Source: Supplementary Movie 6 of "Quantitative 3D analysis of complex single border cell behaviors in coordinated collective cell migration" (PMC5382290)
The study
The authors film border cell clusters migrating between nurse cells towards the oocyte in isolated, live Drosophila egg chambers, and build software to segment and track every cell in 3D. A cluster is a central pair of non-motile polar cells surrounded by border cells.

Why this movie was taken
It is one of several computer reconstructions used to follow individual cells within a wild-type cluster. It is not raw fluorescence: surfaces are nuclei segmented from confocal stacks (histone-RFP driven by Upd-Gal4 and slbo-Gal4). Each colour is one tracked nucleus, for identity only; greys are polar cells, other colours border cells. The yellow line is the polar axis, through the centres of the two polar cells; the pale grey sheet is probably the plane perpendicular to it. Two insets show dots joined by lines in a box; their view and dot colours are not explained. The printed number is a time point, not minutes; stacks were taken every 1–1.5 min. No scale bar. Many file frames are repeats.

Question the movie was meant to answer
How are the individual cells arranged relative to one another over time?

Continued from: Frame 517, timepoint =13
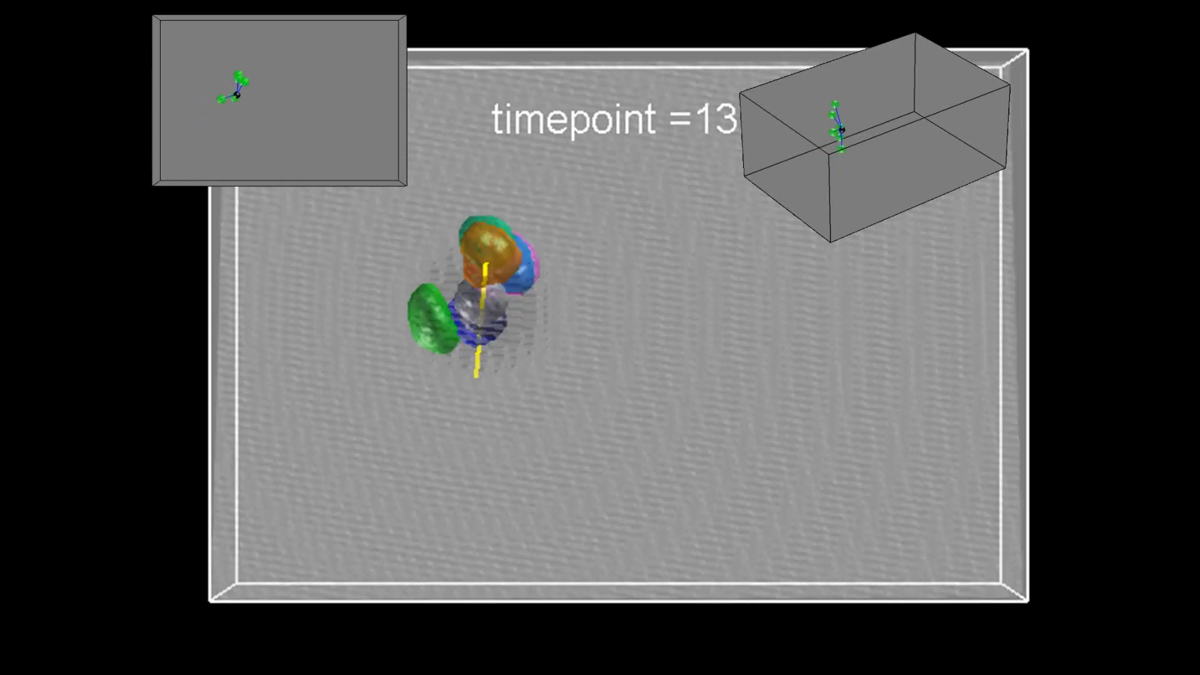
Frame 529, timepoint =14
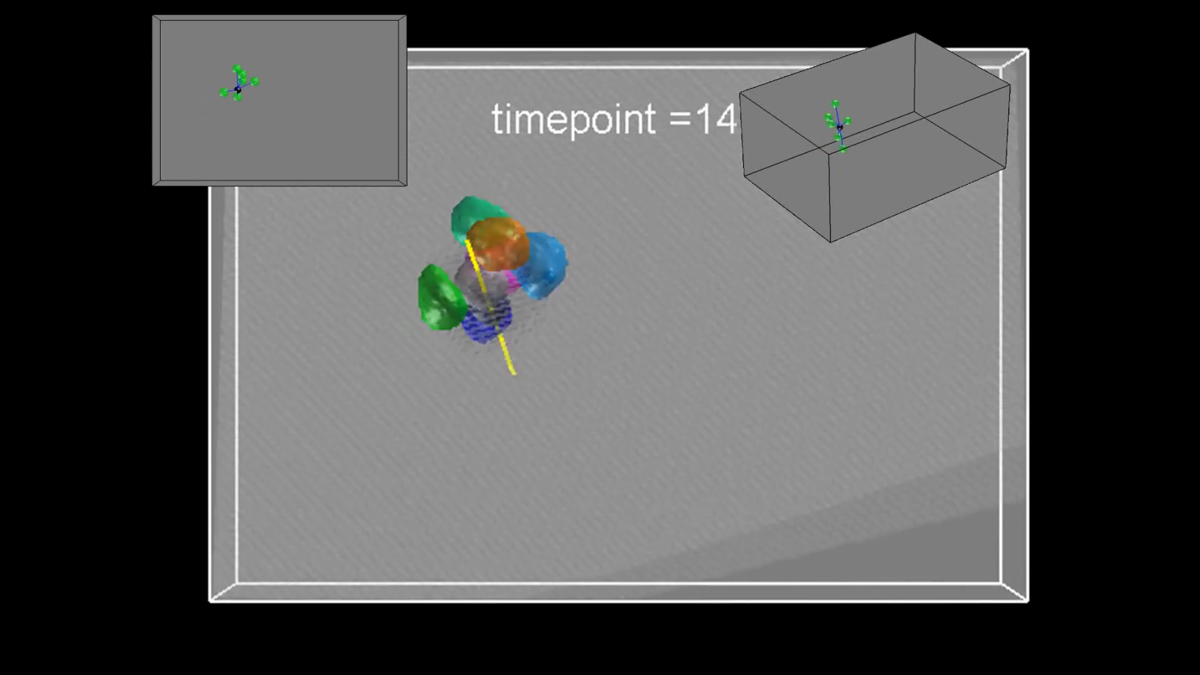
The former outlier takes the exposed flank more fully. In one step (1-1.5 minutes) its nucleus moves farther outward, while the neighbour it first passed slides out on the other side of the border cell beside the polar pair. The inset dots also form a wider star. The renewed reversal of order has therefore held and widened, although the earlier swap lasted only a few time points.

The deeper marked cell moves the opposite way, from a rim beyond the former outlier to beneath the core. Border cells sliding over one another by remodelling E-cadherin contacts would fit, but so would a local roll if these two nuclei lie at different depths. The average distance of the nuclei from the core does not increase once depth is included, so the wider star reflects rearrangement rather than a relaxed, expanding cluster.

The polar pair shifts toward the near-side cell, uncovering the deep border cell beneath it, and its axis tilts further out of depth. The far-flank cell shifts the same way, so the core is not simply fixed while others circulate. An outward nucleus still does not prove leadership.

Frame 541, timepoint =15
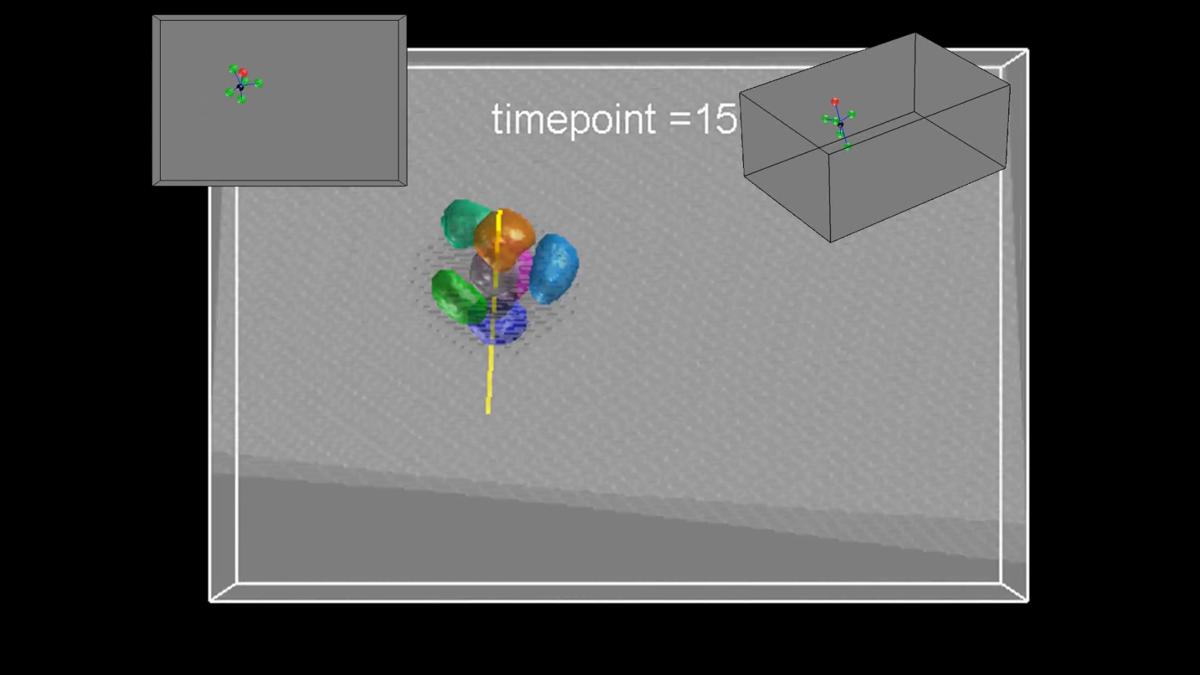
The cluster keeps the neighbour order of the last step while its cells separate further in this view. The former outlier moves farther out on the exposed flank, opening a gap to the border cell beside the polar pair, while the neighbour it first passed slides the opposite way. The deeper marked cell shows more between the former outlier and the core, mostly because it is uncovered. The far-flank cell presses inward instead, and the nuclei's average distance from the core is unchanged when depth is included, so the cluster is not expanding.

Opposing protrusive pulls on cells still anchored to the polar pair by E-cadherin would fit this, though a partial tilt of the cluster could contribute. The polar pair shifts toward the exposed flank, and its axis turns and projects longer, so it now lies more across our view.

The inset's highlighted dot returns, but its position matches the cell beside the polar pair, so it is not a fixed label for the former outlier; it may flag a new event.

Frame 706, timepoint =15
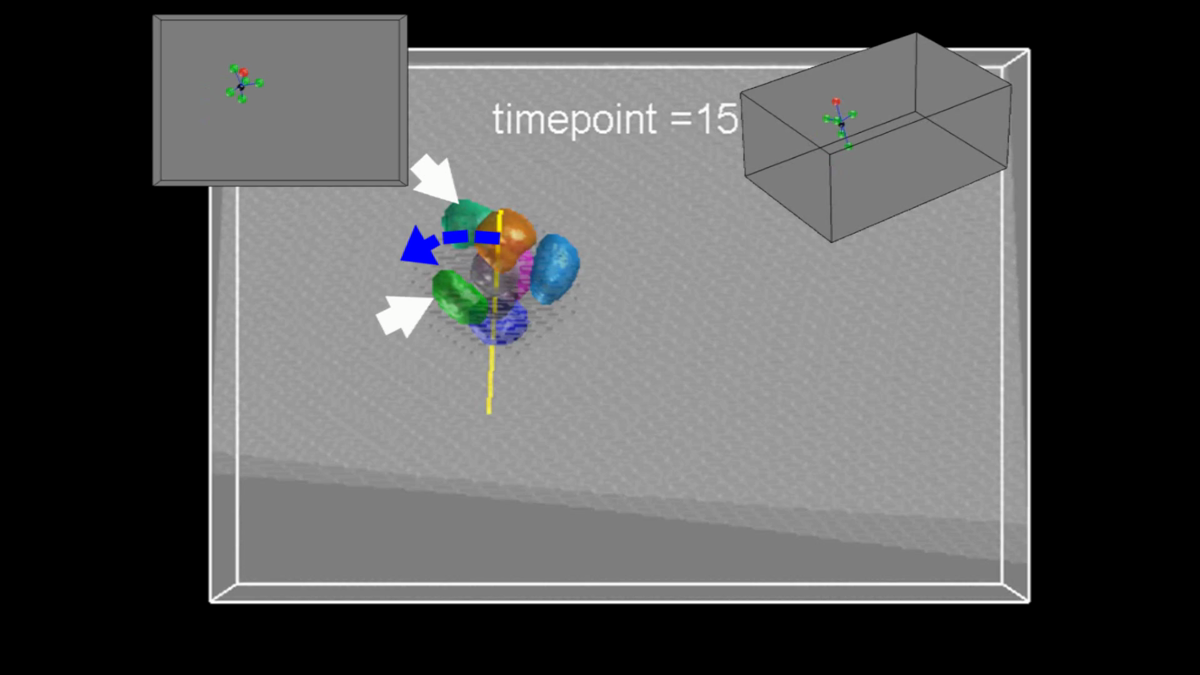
The cluster is unchanged: the time point is still 15 and every nucleus holds its place, so this pause says nothing about how stable the arrangement is. The authors' arrows now pick out the neighbour the former outlier first passed and the far-flank cell. A dashed path leads from the border cell beside the polar pair, whose nucleus overlaps one projected end of the polar axis, outward between those two. The highlighted inset dot matches this cell, so it probably flags the mover in each event, not one fixed cell.

The path suggests that this cell will leave the axis end and insert into the ring around the polar pair. The nuclei there are already apart, but their cell bodies may still touch, so E-cadherin contacts would probably have to be remade. Protrusive pull toward that side could drive it, while a tilt of the cluster could mimic it. The first marked insertion took place but was later undone, so whether this one will last stays open.

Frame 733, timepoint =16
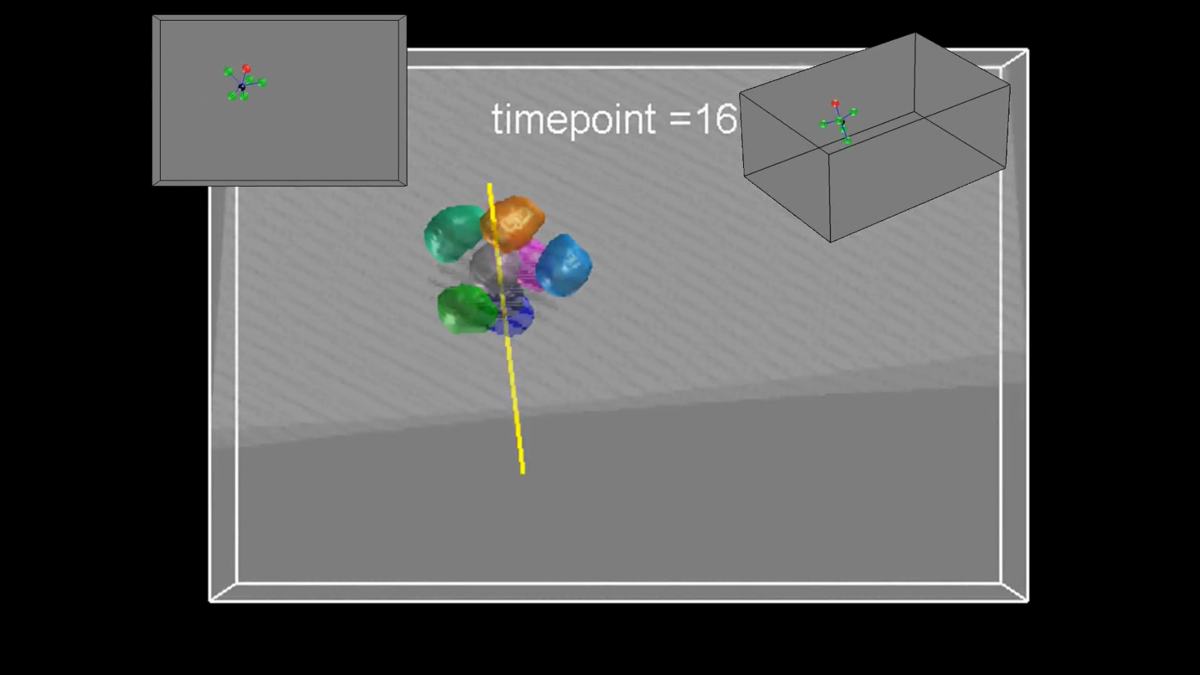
The marked insertion has not begun, but the cluster is turning. In one step (1–1.5 minutes) the marked border cell at the axis end moves outward from the polar pair in this view, slightly away from the dashed path, and still sits beside the projected axis. The neighbour the former outlier first passed slides out from behind it, so some of that nucleus's apparent growth is uncovering. The gap between this neighbour and the far-flank cell remains open and hardly changes.

Those two cells, with the deep cell near the far-flank cell, shift around the core in the same sense, while the marked cell shifts the opposite way. This need not mean sliding: the marked cell is the one nearest to us and the insets show it receding, so a tilted roll could carry it against the others. Local sliding with E-cadherin contacts being remodelled may still contribute. The nuclei's average distance from the core does not rise with depth included, so the cluster is not loosening as a whole.

The polar pair stays nearly central while its axis tilts and projects longer, lying still more across our view, as a roll would also predict.

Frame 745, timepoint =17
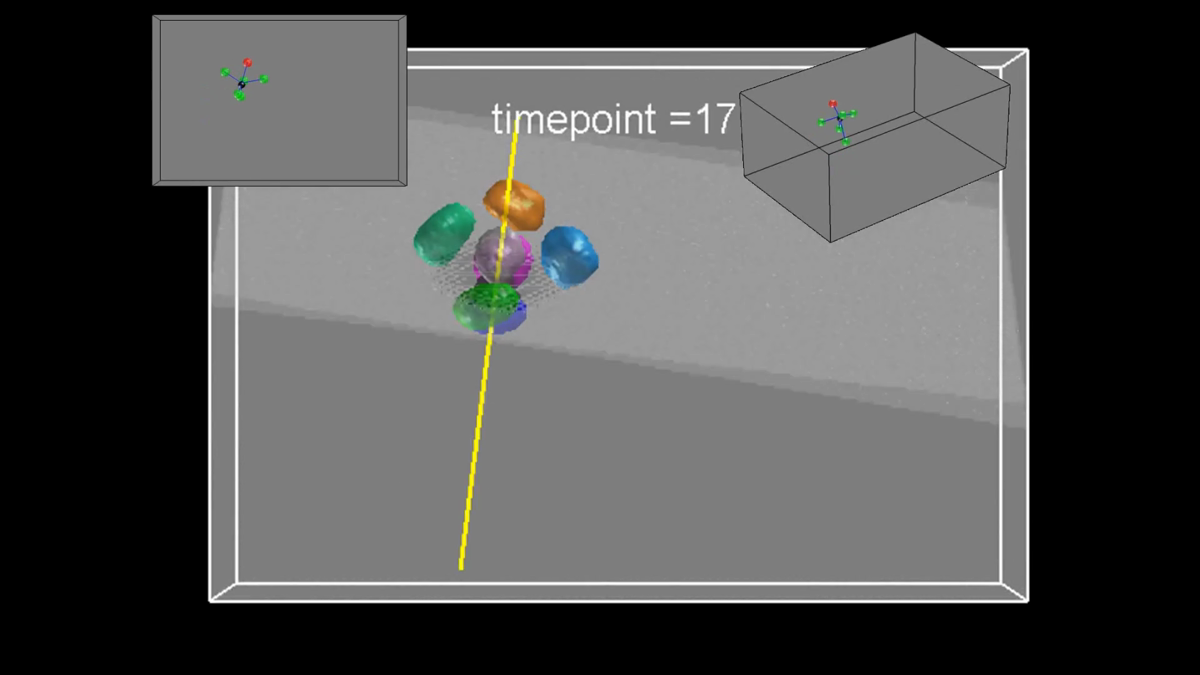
The cluster turns so that its border cells form a clearer ring around the polar core, and the marked border cell still has not inserted. In this step (1–1.5 minutes) its nucleus moves farther outward in our view and now straddles one projected end of the polar axis, with gaps opening to the core and to the neighbour the former outlier first passed. The gap it is expected to enter, between that neighbour and the far-flank cell, hardly widens as the far-flank nucleus slides toward the opposite end of the axis, over the deep cell there.

A roll can account for much of this step: with depth included, the nuclei stay at about the same average distance from the core, and the marked cell continues to recede from us. Its own outward protrusive pull could add to this, but separated nuclei do not show that cell contacts have broken. The deeper marked cell slides beneath a polar nucleus while the former outlier edges away from it, so some local sliding may continue.

The polar axis turns and projects much longer. The polar pair now lies more nearly across our view, making the axis ends easier to judge than before.

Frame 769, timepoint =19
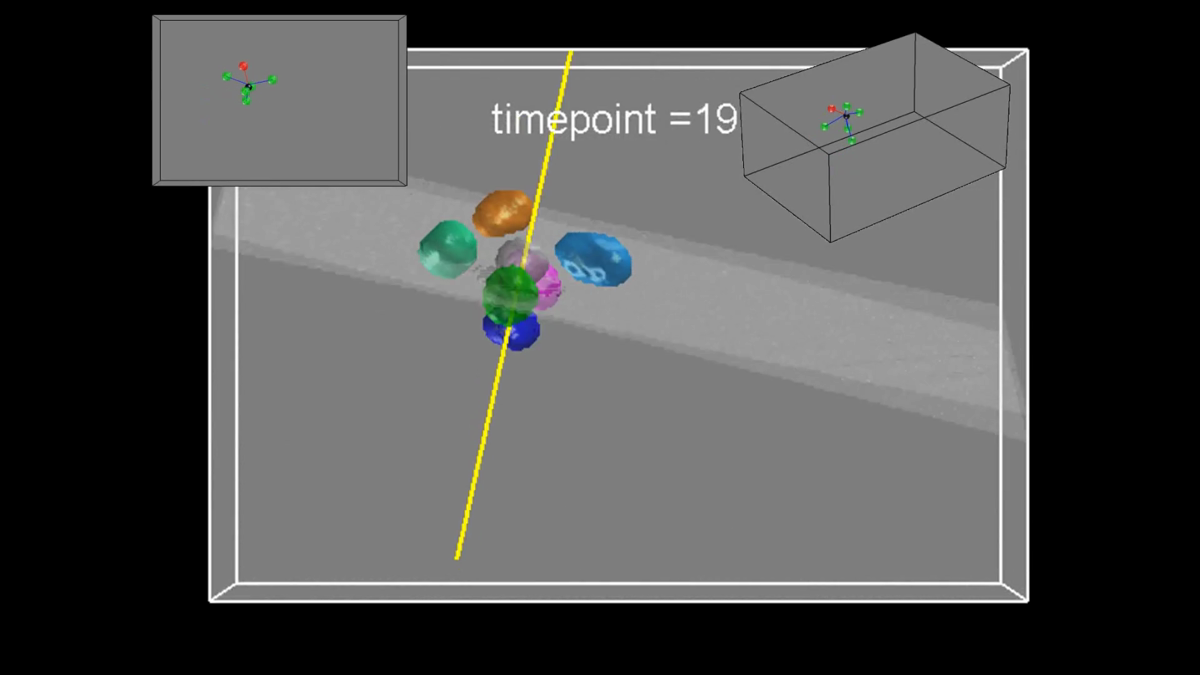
The marked border cell moves off the centre of the polar axis end. Over 2-3 minutes its nucleus goes from straddling the axis to lying beside it, closer to the neighbour the former outlier first passed. Most of this comes in the second step, when the axis also swings and the polar pair shifts the other way, so about half of the separation is the core moving beneath the cell, not the cell crawling. It has not yet passed between its two expected neighbours.

The former outlier moves farther out. In the companion surface reconstruction it has a long forward extension through this interval, as a leading cell would. The deeper marked cell slides from beneath the polar nucleus toward the side between the former outlier and the far-flank cell, while the far-flank nucleus draws inward, uncovering the other deep cell at the opposite axis end. These movements look unequal, but the far-flank cell is near us and the deeper marked cell is far, and a single roll of roughly 20° accounts for about half of the motion. Local sliding, probably with E-cadherin contacts being remade, may supply the rest. The roll would also turn the axis, which now lies even more across our view.

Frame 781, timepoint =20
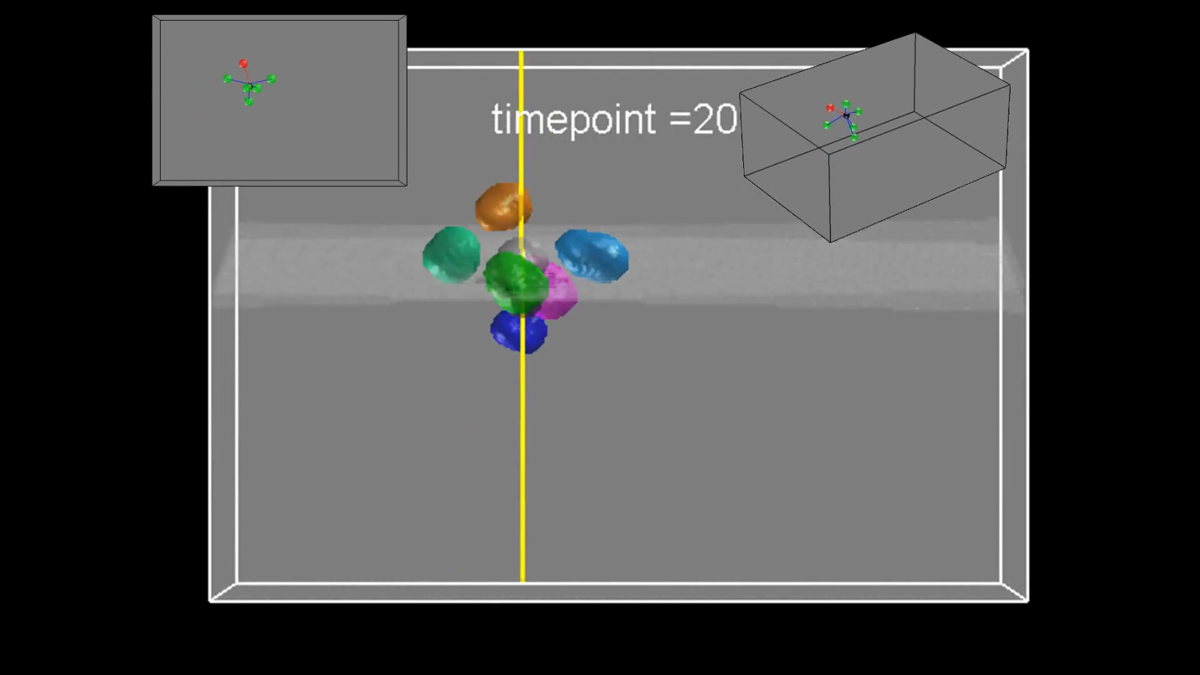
The marked border cell makes no further progress toward its expected place; instead the polar core has turned slightly back under it. In this step (1-1.5 minutes) its nucleus shifts only slightly outward, but the swinging polar axis now crosses its edge again. Its gap to the neighbour the former outlier first passed widens a little.

Most movement is on the opposite side of the core. The far-flank cell slides inward over the polar pair, covering more of it, and draws away from the deep cell at the other axis end. The deeper marked cell moves outward toward the former outlier's side. These two lie on opposite sides of the core in depth, so their opposing shifts are what a roll would produce. Taking depth from the insets, one rotation of about 45° accounts for roughly two-thirds of the border cells' movement around the core since time point 15. The polar axis has swung from depth into our view over the same interval, so the whole cluster probably rolled, with only modest sliding and remaking of E-cadherin contacts. The former outlier barely moves and keeps the exposed flank.

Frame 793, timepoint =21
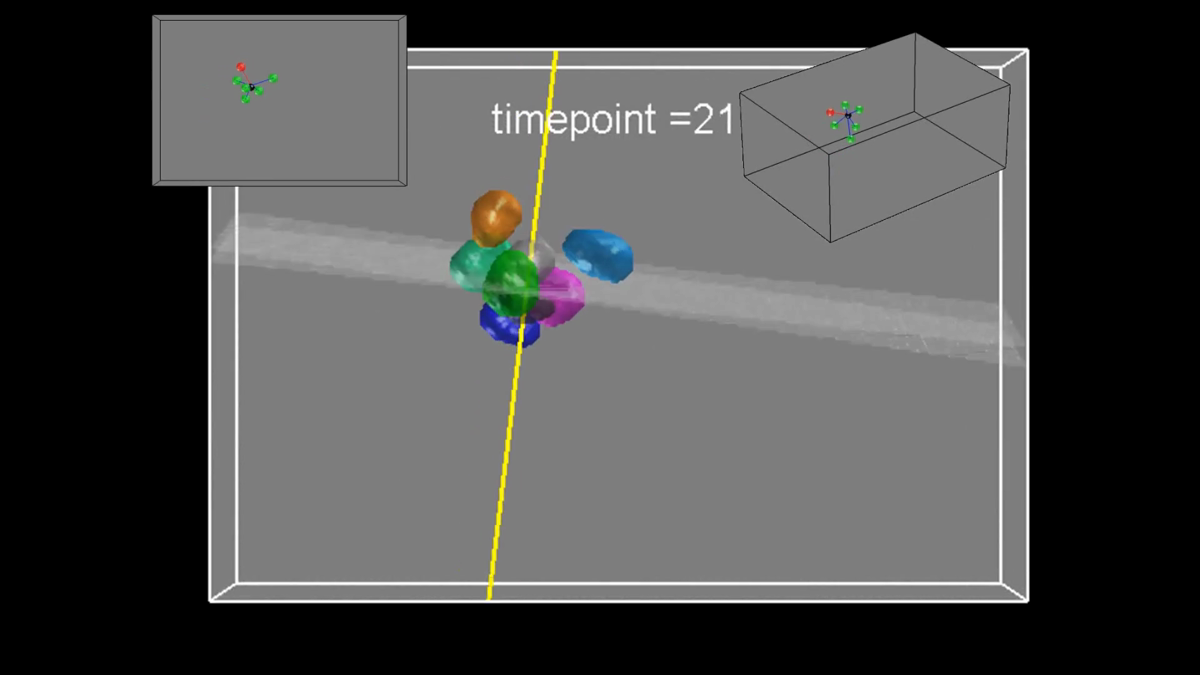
The marked border cell leaves the axis end again, and its neighbours close in around it. In this step (1–1.5 minutes) its nucleus draws slightly inward, away from the axis, while the axis swings the other way and leaves a clear space beside it. As before, the turning core accounts for more of this separation than the cell's own movement.

The larger mover is the neighbour the former outlier first passed: it slides inward until its nucleus is partly covered by both the marked cell and the far-flank cell. The projected gap the marked cell was expected to enter has therefore closed, although the nuclei may lie at different depths. Insertion could now mean climbing over this neighbour rather than passing through an open space.

The deep cell at the other axis end also draws in, while the former outlier edges outward, so tightening is one-sided. Local actomyosin contraction with E-cadherin contacts being remade would fit, as would a partial roll. The polar pair shifts slightly toward the former outlier.

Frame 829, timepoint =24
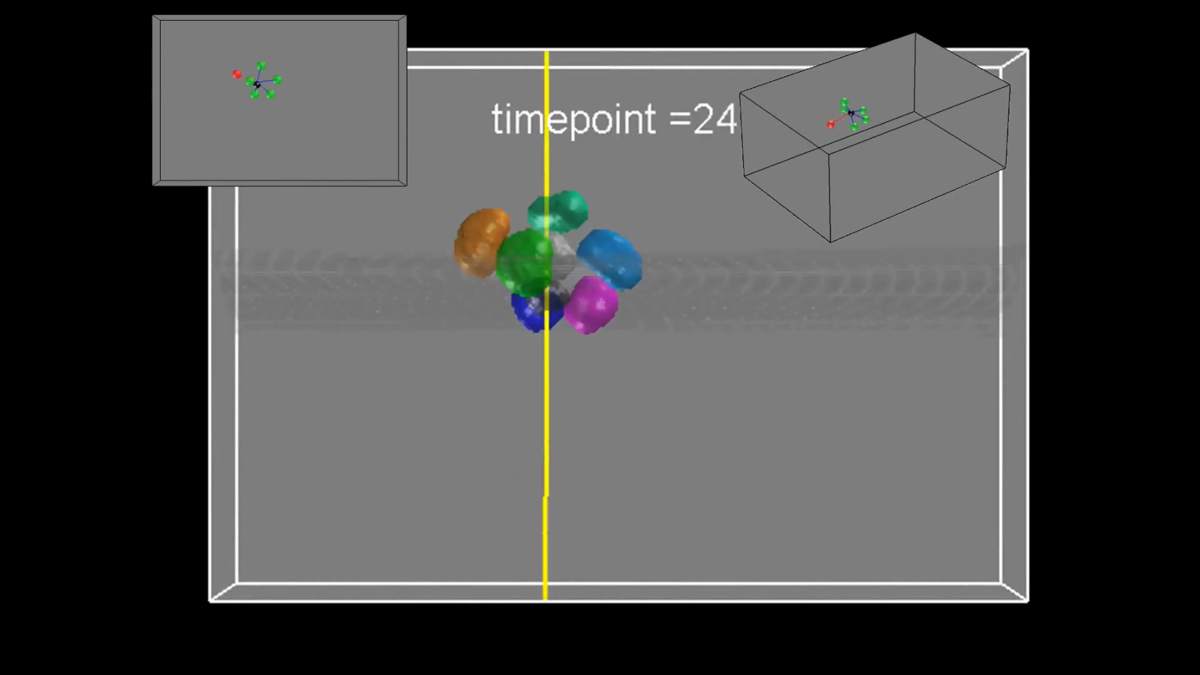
The marked border cell has inserted, giving up the axis end to the neighbour the former outlier first passed. Over three time points (3–4.5 minutes), its nucleus slides off the polar axis onto the side of the cluster, next to the far-flank cell. The neighbour goes the other way: it slips almost out of sight behind these two nuclei, then emerges on the axis by time point 23. The marked cell therefore reaches its predicted place mainly by crossing over this neighbour in depth, not through an open gap. Its nucleus lengthens during the crossing, then becomes somewhat rounder, as squeezing would predict, although viewing angle could contribute.

The deep cells and polar pair shift toward the former outlier, closing its gap. A roll could explain opposite shifts at different depths, but with depth taken from the insets no single rotation accounts for more than about a tenth of the movement, and the two exchanging cells move most. Border cells therefore slid past one another, probably remaking E-cadherin contacts. The polar axis turns into our viewing plane, making the exchange easier to trust.

